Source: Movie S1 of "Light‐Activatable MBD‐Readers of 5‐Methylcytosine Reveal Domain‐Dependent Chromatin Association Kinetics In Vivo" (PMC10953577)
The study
The authors put a photocaged serine at the DNA-contacting face of human MBD1, a protein that reads methylated CpG. The cage is meant to block DNA binding until a short light pulse (395 nm LED, 50 ms) removes it, leaving natural serine. They use this in mouse NIH/3T3 fibroblasts to study how MBD1 associates with pericentromeric DNA.

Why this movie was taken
It is a time-resolved light-activation experiment. Three panels show the same nucleus. Left: SiR-DNA, a DNA stain; its bright spots mark chromocenters (pericentromeric heterochromatin). Middle: caged hMBD1-S45->1 tagged with EGFP. Right: a caged control, hMBD1-R22C+R44C-S45->1, tagged with mCherry, with two residues that contact methylated CpG mutated. Both are uncaged together. Labels read "Before light" and "After light"; the clock runs from 00:00:00 to 01:00:00, apparently h:min:s. The text describes 10 min intervals for 20 min before light, then 4 min intervals for 28 min; the movie's own spacing after light is not stated. Scale bar 10 µm.

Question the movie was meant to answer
Does the distribution of either protein in the nucleus change after the light pulse, and if so, where and how fast?

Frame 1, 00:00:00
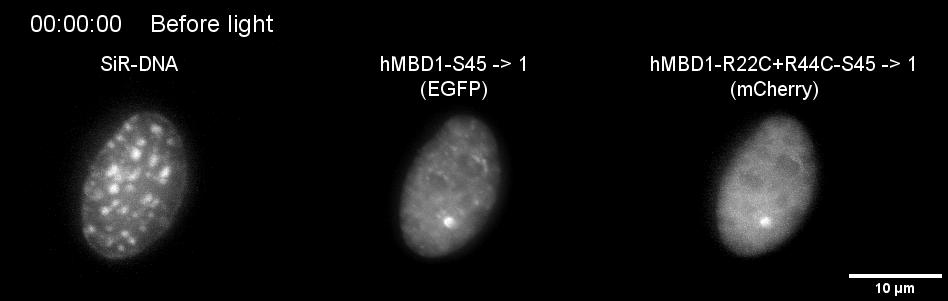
This mouse fibroblast nucleus gathers the pericentromeric satellite DNA of several chromosomes into chromocenters, seen here as dozens of compact SiR-DNA spots. From other work, these AT-rich repeats carry densely methylated CpGs. MBD1 reads such sites through its MBD domain, where R22 and R44 contact the methylated CpG, and it can recruit silencing factors. The cage on S45 should obstruct the DNA-facing surface. Light restores serine in proteins already made and in the nucleus, so any redistribution would report binding and its aftermath rather than synthesis or import. The double mutant, uncaged in the same nucleus, tests whether that depends on methyl-CpG contacts.

Before light, both proteins are mostly spread through the nucleoplasm, and neither reproduces the chromocenter pattern, as expected if the MBD is blocked. Both are depleted from rounded regions, probably nucleoli. The EGFP protein also forms faint streaks and small spots, some beside these regions, that are weaker in the mCherry control; residual binding or MBD1's other domains could explain them. Both proteins share one bright focus, so it needs neither uncaging nor intact R22 and R44. It may be a nuclear body or an aggregate, and must be kept apart from any light-induced enrichment.

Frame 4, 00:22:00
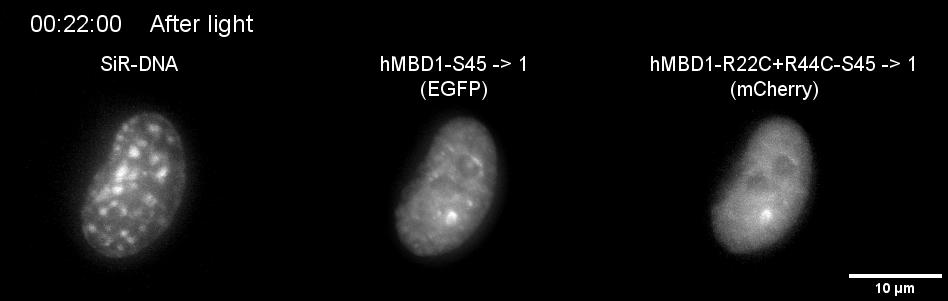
Two minutes after the pulse, neither protein has clearly redistributed. The EGFP reader still fills the nucleoplasm; over SiR-DNA chromocenters it is only about 9% brighter than its surroundings, against 1–6% in the dark frames, and its graininess is no greater than before light. A first trace of binding is possible, but the nucleus is changing shape in the same interval. Throughout the 20 dark minutes both proteins stayed largely diffuse, so the cage appears to hold. Nuclear proteins of this size usually cross a nucleus within seconds to tens of seconds, so travel alone probably does not explain the lag. Completion of the cage's release chemistry, or competition with endogenous methyl-CpG readers for sites, could be slower.

The shared focus persists. The mCherry mutant also shows a faint arc beside a probable nucleolus, as it did in the dark, and by 20 min a weak second spot about 2 µm from the focus that coincides with an EGFP spot. These structures therefore need neither light nor intact R22 and R44.

The nucleus is indenting on one side, where chromocenters lie closer together. That flank was already flattening by the time of irradiation, so cytoskeletal force is a likelier cause than MBD1 binding.

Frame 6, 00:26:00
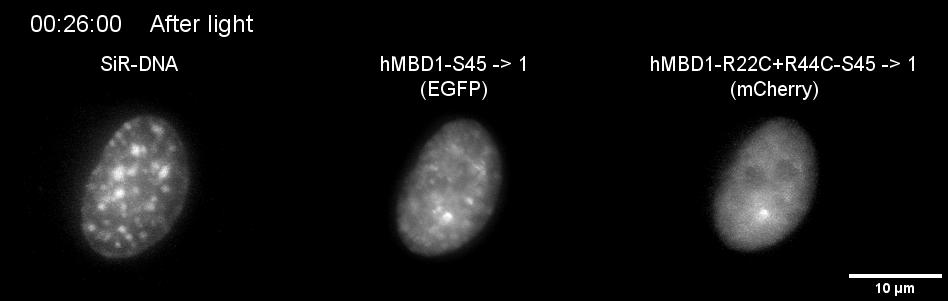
By about six minutes after the pulse, the EGFP reader may be starting to leave its diffuse pool. Its nucleoplasm is grainier, with more small spots than at 22 min, while the mCherry mutant stays smooth apart from the shared focus and faint signal near a nucleolus and beside the focus. That difference would fit uncaged MBD domains beginning to hold methylated CpGs through R22 and R44. The evidence is still weak: some EGFP spots lie near chromocenters, but the brightest SiR-DNA chromocenters are not clearly enriched, and several spots predate light.

The nucleus has meanwhile rounded out. Its indentation persisted at 24 min and had largely gone by 26 min, with the crowded chromocenters on that flank spreading apart. Such rapid reversal favours a passing mechanical load, probably cytoskeletal, over chromatin compaction by MBD1. Because this reshaping may also bring different chromatin into focus, the EGFP graininess needs to persist before it counts as binding.

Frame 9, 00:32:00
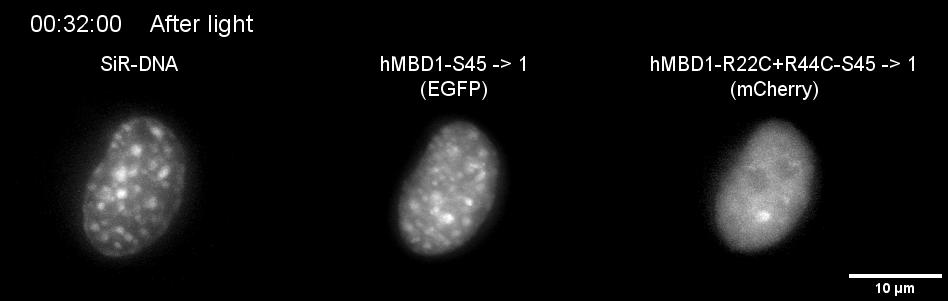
The uncaged EGFP reader is now progressively moving from its diffuse pool onto discrete chromatin sites. The graininess I doubted at 26 min has persisted and strengthened, and by 32 min distinct spots fill much of the nucleus. Many appear to match SiR-DNA chromocenters, including smaller ones toward the lower pole, although EGFP brightness does not simply follow DNA-stain brightness and substantial nucleoplasmic signal remains. The mCherry mutant, exposed to the same light, stays smooth apart from its old focus and faint perinucleolar patches. This makes a focus shift or general chromatin change an unlikely cause and points to methyl-CpG contacts through R22 and R44.

The build-up over minutes fits a growing bound fraction, with each molecule probably still exchanging. Its pace may reflect gradual cage release or competition for sites, which the movie cannot separate.

The same flank flattens and indents again by 30–32 min, supporting a recurring, probably cytoskeletal, load rather than an effect of MBD1.

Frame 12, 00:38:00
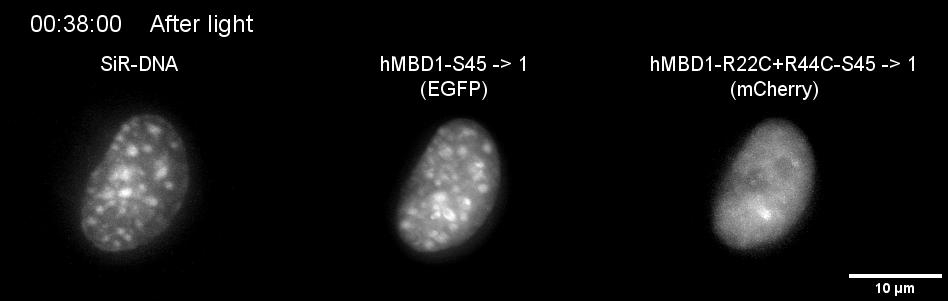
The uncaged EGFP reader is consolidating on chromocenters about 18 minutes after the pulse. Its fine graininess at 32 min has become fewer, rounder, better-separated spots, and more of them match SiR-DNA chromocenters, now including several at the upper pole and along the far side. The chromocenters were already there, so the reader is probably accumulating on existing methylated satellite DNA rather than building new compartments. Considerable nucleoplasmic signal remains, and the brightest central SiR-DNA cluster is still not the brightest in EGFP. Accessible methyl-CpG density, or endogenous readers already on the sites, may therefore set occupancy more than DNA amount.

The mCherry mutant still forms no chromocenter pattern, strengthening the case for R22 and R44. It does brighten broadly around the old focus by 38 min, and EGFP brightens there too. Because the flank is indenting again, local nuclear thickness or focus is a likelier explanation than mutant binding.

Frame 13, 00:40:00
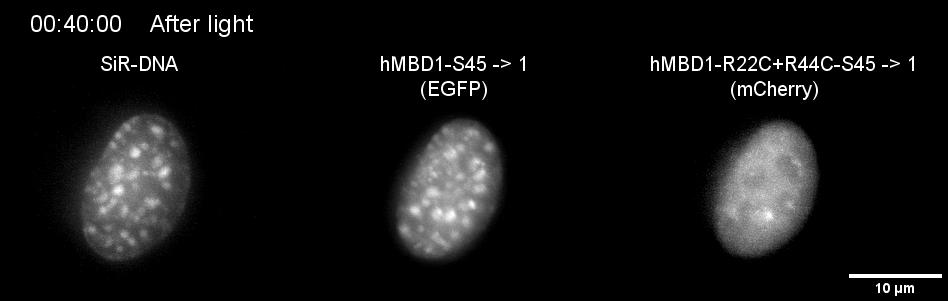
The uncaged EGFP reader stays on its chromatin sites while the nucleus changes shape. Between 38 and 40 min the indented flank fills out and the nucleus returns to an oval, and the crowded chromocenters there spread apart. EGFP spots remain distinct through this change and many still match SiR-DNA chromocenters, so the reader appears to be carried with the chromatin. Individual molecules may still be exchanging. Enrichment itself has grown little, if at all, in these two minutes.

The mCherry mutant's broad brightening shrinks back to the old compact focus as the flank relaxes, which supports local thickness or focus over mutant binding. Faint mutant patches on either side of the focus are clearer now, and at least one lies close to a bright EGFP spot. Some of the brightest EGFP spots may therefore include contacts independent of R22 and R44, perhaps through MBD1's other domains. The many chromocenter-like EGFP spots still have no mutant counterpart.

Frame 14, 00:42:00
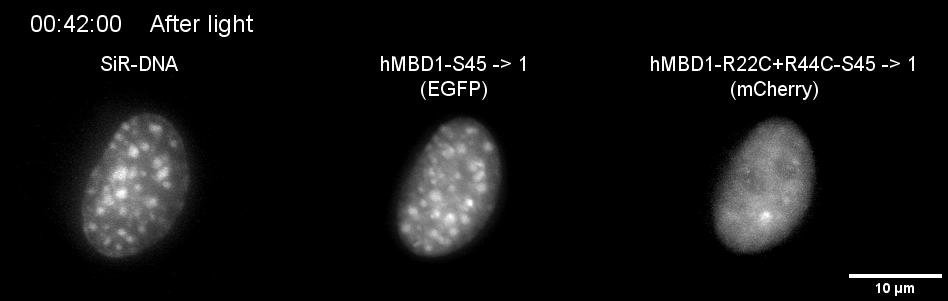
The uncaged EGFP reader holds its chromocenter pattern about 22 minutes after the pulse, with a slight gain in contrast over the nucleoplasm. EGFP over chromocenters is now roughly 35% brighter than its surroundings, against about 30% at 40 min, but focus alone could shift it this much. Most spots seen at 40 min are still there, and many match SiR-DNA chromocenters, although the bright central DNA cluster remains only moderately enriched. Two minutes is too short to tell a plateau from slow accumulation. The remaining nucleoplasmic signal could be exchanging reader, molecules still caged, or out-of-focus protein.

The mCherry mutant still forms no chromocenter pattern. Its old focus persists, and the perinucleolar arc shrinks to a small spot. Of the patches beside the focus, the one lying close to a bright EGFP spot fades somewhat but stays above its surroundings. It has been faintly present since before light, so a second site probably holds protein without intact R22 and R44.

The upper flank is flattening slightly again, without visibly disturbing the EGFP pattern.

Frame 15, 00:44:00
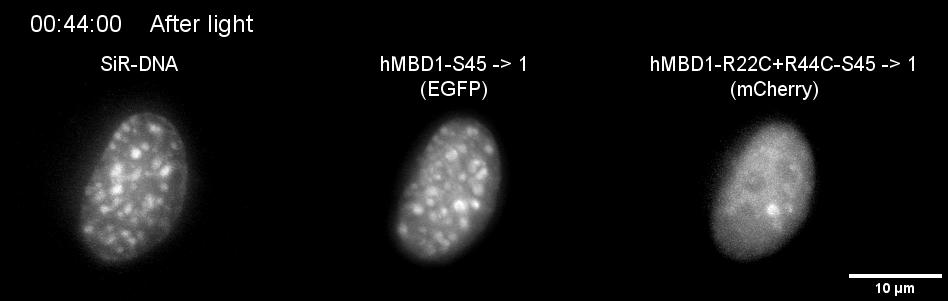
The nucleus shifts or tilts over these two minutes while the uncaged EGFP reader stays on its chromatin sites. Chromocenters rearrange in SiR-DNA, and the shared focus moves inward from the lower pole, by roughly 1 µm relative to the nuclear outline. The mutant's diffuse signal also dims over that pole, as a small roll of the nucleus or a different focal plane would produce. EGFP spots look larger and rounder, and many still match SiR-DNA chromocenters, but their measured excess over the nucleoplasm is no higher than at 42 min. Their apparent growth therefore cannot be counted as more binding.

The mCherry mutant still lacks the chromocenter pattern. Its focus looks rounder, and a small patch beside the focus is distinct and aligned with a bright EGFP spot. One or a few sites may thus retain both proteins without intact R22 and R44. That would not explain the many EGFP spots without mutant counterparts.

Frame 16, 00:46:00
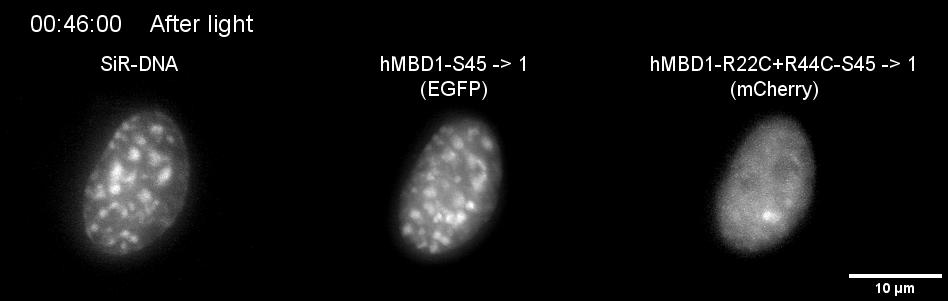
The nucleus appears to roll or shift back, and the uncaged EGFP reader again follows its chromatin. The shared focus returns about 1 µm toward the lower pole relative to the outline, largely undoing its 42–44 min move. That reversal favours a change of orientation or focal plane over directed transport of the body. EGFP spots look smaller and more closely packed, so the larger, rounder spots at 44 min did not mark lasting growth.

Beside a probable nucleolus, EGFP forms a curved chain that joins two SiR-DNA chromocenters. In mouse nuclei chromocenters often sit against nucleoli, so the reader is probably marking perinucleolar satellite DNA at those two places. The upper part of the chain is different: the mCherry mutant has a faint streak there too, where both proteins already had an arc before light. That part probably does not depend on R22 and R44.

The mutant's focus is elongated, perhaps overlapping a neighbouring patch in this view, and another faint patch still coincides with an EGFP spot. Retention without R22 and R44 thus remains possible at a few sites, while the wider chromocenter pattern still appears to need them.

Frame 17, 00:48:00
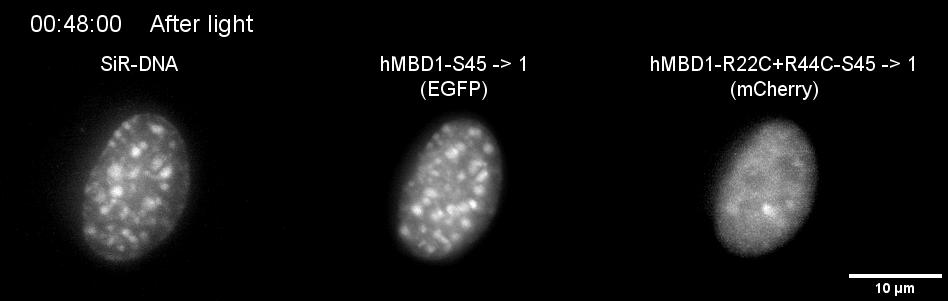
The nucleus seems to rock back toward its 44 min orientation or focal plane, about 28 minutes after the pulse, and the uncaged EGFP reader moves with its chromatin. The shared focus again sits deeper in from the lower pole, by a little under 1 µm, and SiR-DNA and EGFP spots rearrange together. The perinucleolar chain breaks into separate rounder spots, many still matching chromocenters. Because similar rounding appeared at 44 min and then reversed, it is not evidence of further loading; occupancy has probably changed little, though a slow rise cannot be excluded.

The mCherry mutant's focus becomes compact again, with a faint patch on each side, as at 40 min; at least one lines up with an EGFP spot. Their return supports a few persistent sites that drift in and out of view and hold protein without intact R22 and R44. The mutant still lacks the wider chromocenter pattern, so methyl-CpG contacts remain the best explanation for that.

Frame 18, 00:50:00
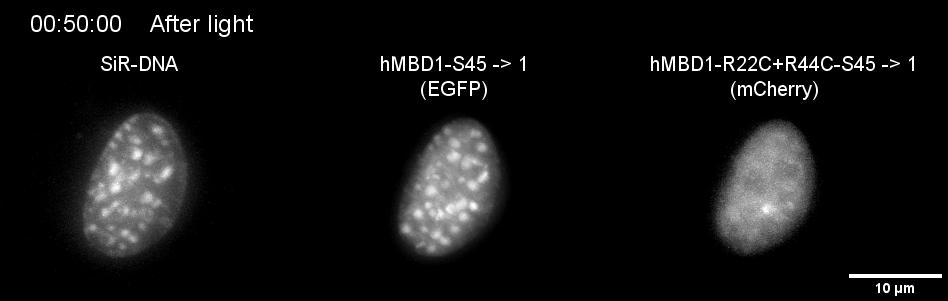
The uncaged EGFP reader remains on its chromatin sites 30 minutes after the pulse, and accumulation there has slowed rather than clearly stopped. The last two minutes show no clear change, but the contrast of the EGFP spots is about a fifth higher than at 38 min, while the SiR-DNA pattern keeps its contrast. Its spots look somewhat smaller and crisper than at 48 min, many still match SiR-DNA chromocenters, and a substantial nucleoplasmic pool remains. Late uncaging or slow displacement of endogenous readers could feed such a tail. Bound molecules may still be exchanging, which images of total fluorescence cannot show; the related reader MeCP2 stays bound for only seconds in mouse neurons (PMC6957317).

The upper flank flattens slightly again, giving the nucleus a narrower upper end. This time the shared focus keeps its depth from the lower pole, so the small change in spot appearance more likely reflects reshaping than another rocking movement.

The mCherry mutant still lacks the chromocenter pattern. Of the patches beside its focus, one persists while the other becomes more diffuse, and a faint perinucleolar patch fades. Retention without R22 and R44 is therefore convincing only at the focus and perhaps one neighbouring site.

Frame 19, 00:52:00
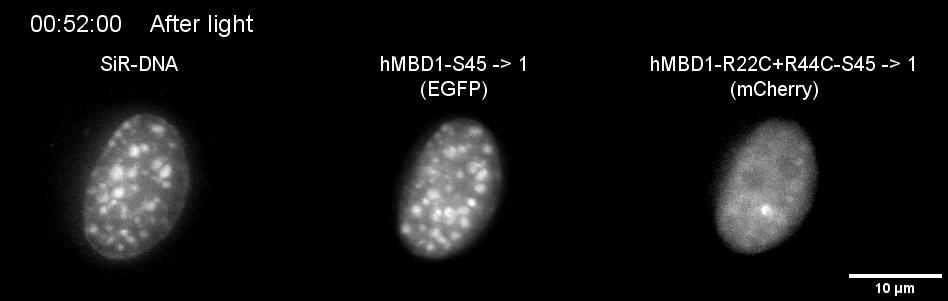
The uncaged EGFP reader keeps its chromocenter pattern 32 minutes after the pulse. The upper flank fills out slightly, and chromocenters regroup modestly in SiR-DNA. EGFP spots look a little broader, and over chromocenters the reader is about 35–40% brighter than its surroundings. This exceeds the value at 50 min, but frames two minutes apart also scatter with shape and focus, so the step alone is not proof of loading. It is in line with the slow upward drift since 38 min and gives no sign of loss from the sites as the nucleus deforms.

The mCherry mutant still shows no such pattern. Its focus looks rounder while keeping its place in the nucleus, and a probable nucleolus stands out more clearly. The small neighbouring patch persists but sits roughly half a micrometre further toward the upper pole relative to the focus, close to a bright EGFP spot. The two are therefore probably separate structures that deform with the nucleus, strengthening the case for one extra site holding protein without intact R22 and R44. A fainter patch reappears beside another probable nucleolus, but such patches have come and gone before.

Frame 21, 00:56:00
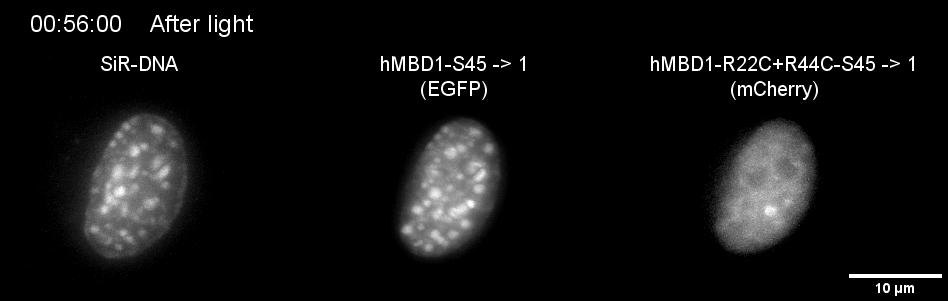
The uncaged EGFP reader holds its chromocenter pattern 36 minutes after the pulse. Its excess over the nucleoplasm is close to that at 52 min but above that at 38 min, so any approach to balance is slow. The nucleus meanwhile deforms: one flank flattens by 54 min and stays so, and the chromocenters along it crowd into a chain in SiR-DNA. EGFP remains only moderate there, so occupancy still does not simply follow DNA amount. A row of EGFP spots near the shared focus draws together into an almost continuous band, probably through reshaping or a change of focal plane rather than new binding.

The mCherry mutant still lacks the chromocenter pattern. Its extra patch remains aligned with a very bright EGFP spot but now lies nearer the focus, about 2 µm away versus almost 3 µm at 52 min. This strengthens the case for a separate site, carried with chromatin, that retains protein without intact R22 and R44. A faint mutant arc also reappears beside a better-defined probable nucleolus, suggesting that its coming and going is at least partly a matter of focus.

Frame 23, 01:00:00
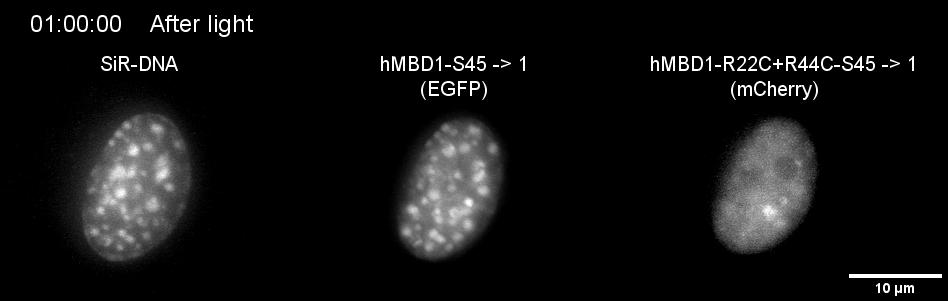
The uncaged EGFP reader is still slowly gaining on chromocenters 40 minutes after the pulse, when it is about 40% brighter there than in the surrounding nucleoplasm. Between 58 and 60 min the nucleus broadens slightly. The crowded SiR-DNA chain along the flank loosens, and the EGFP band near the shared focus separates into spots, so the band reflected reshaping or focus. That relaxation may flatter the last step, but the rise since 38 min spans many changes of shape. The shared focus has gone the other way in EGFP: from about 2.5 times the nucleoplasm in the dark to about 1.8, while the mutant's focus stays near 2. Some reader may have left it for methylated DNA.

The mutant still lacks the wider pattern, so stable enrichment there appears to need R22 and R44. Its extra patch stays about 2 µm from the focus and aligned with one of the brightest EGFP spots, so that site's brightness is a poor measure of methyl-CpG binding. At 58 min the perinucleolar arc sharpens into a thin streak, with a similar EGFP streak there, then shrinks to a small spot. This resembles the faint streaks seen before light and probably reflects a thin structure crossing the focal plane.

Overall, redistribution was first suspected about 6 minutes after light, was distinct by 12 and about half to two-thirds of its visible extent by 18. It slowed afterward without a demonstrated plateau.

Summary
MBD1 reads methylated CpG, which is dense in the satellite DNA that mouse nuclei gather into chromocenters. A cage on S45 should block the DNA-facing surface until light restores serine. During 20 dark minutes both proteins stayed mostly diffuse, apart from one shared focus and faint, partly perinucleolar structures. After the pulse the EGFP reader changed little by 22 min and became grainier by about 26 min. It formed distinct spots by 32 min and matched many SiR-DNA chromocenters by about 38 min. There it was about 30% brighter than the surrounding nucleoplasm at 38 min and 40% at 60 min, so loading slowed without a demonstrated plateau, and a nucleoplasmic pool remained. The mCherry double mutant never formed this pattern, keeping only the focus, a neighbouring patch and variable perinucleolar signal. Diffusion takes seconds, and the related reader MeCP2 stays bound for only seconds (PMC6957317). If MBD1 is similar, the minutes-long rise probably reflects gradual cage release or competition for sites. The nucleus repeatedly deformed and shifted while EGFP spots moved with their chromatin.

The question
Yes for the EGFP reader: it moves from the nucleoplasm to many chromocenters, as 0 against 32, 50 and 60 min shows. Change is suspected about 6 minutes after light and distinct by 12. About half to two-thirds of the visible change is reached by 18, and a slower rise continues to 40. The mutant shows no comparable redistribution in the same frames, so enrichment appears to need the methyl-CpG contacts through R22 and R44. The movie answers where clearly and how fast only approximately. Changes of shape and focus, as at 44 min, disturb spot measurements, brightness appears rescaled from frame to frame, and the start is subtle. This is one nucleus, without proof that the mutant was uncaged equally or a separation of binding rate from cage-release rate.

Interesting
1. EGFP occupancy only loosely follows SiR-DNA brightness; the bright central cluster stays moderate at 32–38 min. Accessible methylation or endogenous readers may vary between chromocenters, or SiR-DNA may report DNA unevenly. Moderately sure. Test with 5-methylcytosine and MeCP2 staining, three-dimensional imaging, and removal of MeCP2 or Dnmt1.

2. A focus, and probably one neighbouring patch, hold the mutant protein. Both predate light; the patch aligns with an EGFP spot at 20 min and a very bright one at 44 and 60 min. EGFP bleed-through is unlikely to explain it, because the many EGFP chromocenters leave no mutant pattern. Relative to the nucleoplasm, the focus loses EGFP after light but not mutant protein, as if some reader leaves for methylated DNA. The structures could be nuclear bodies, aggregates or sites bound by other MBD1 domains. Sure of the focus, less of the patch and the loss. Test with single-colour controls, PML staining, domain deletions and FRAP.

3. One nuclear flank indents and relaxes within minutes, beginning before light, so MBD1 binding is unlikely to drive it. Cytoskeletal load is my guess. Sure of the deformation, not its cause. Test by imaging actin and microtubules, with and without inhibitors.

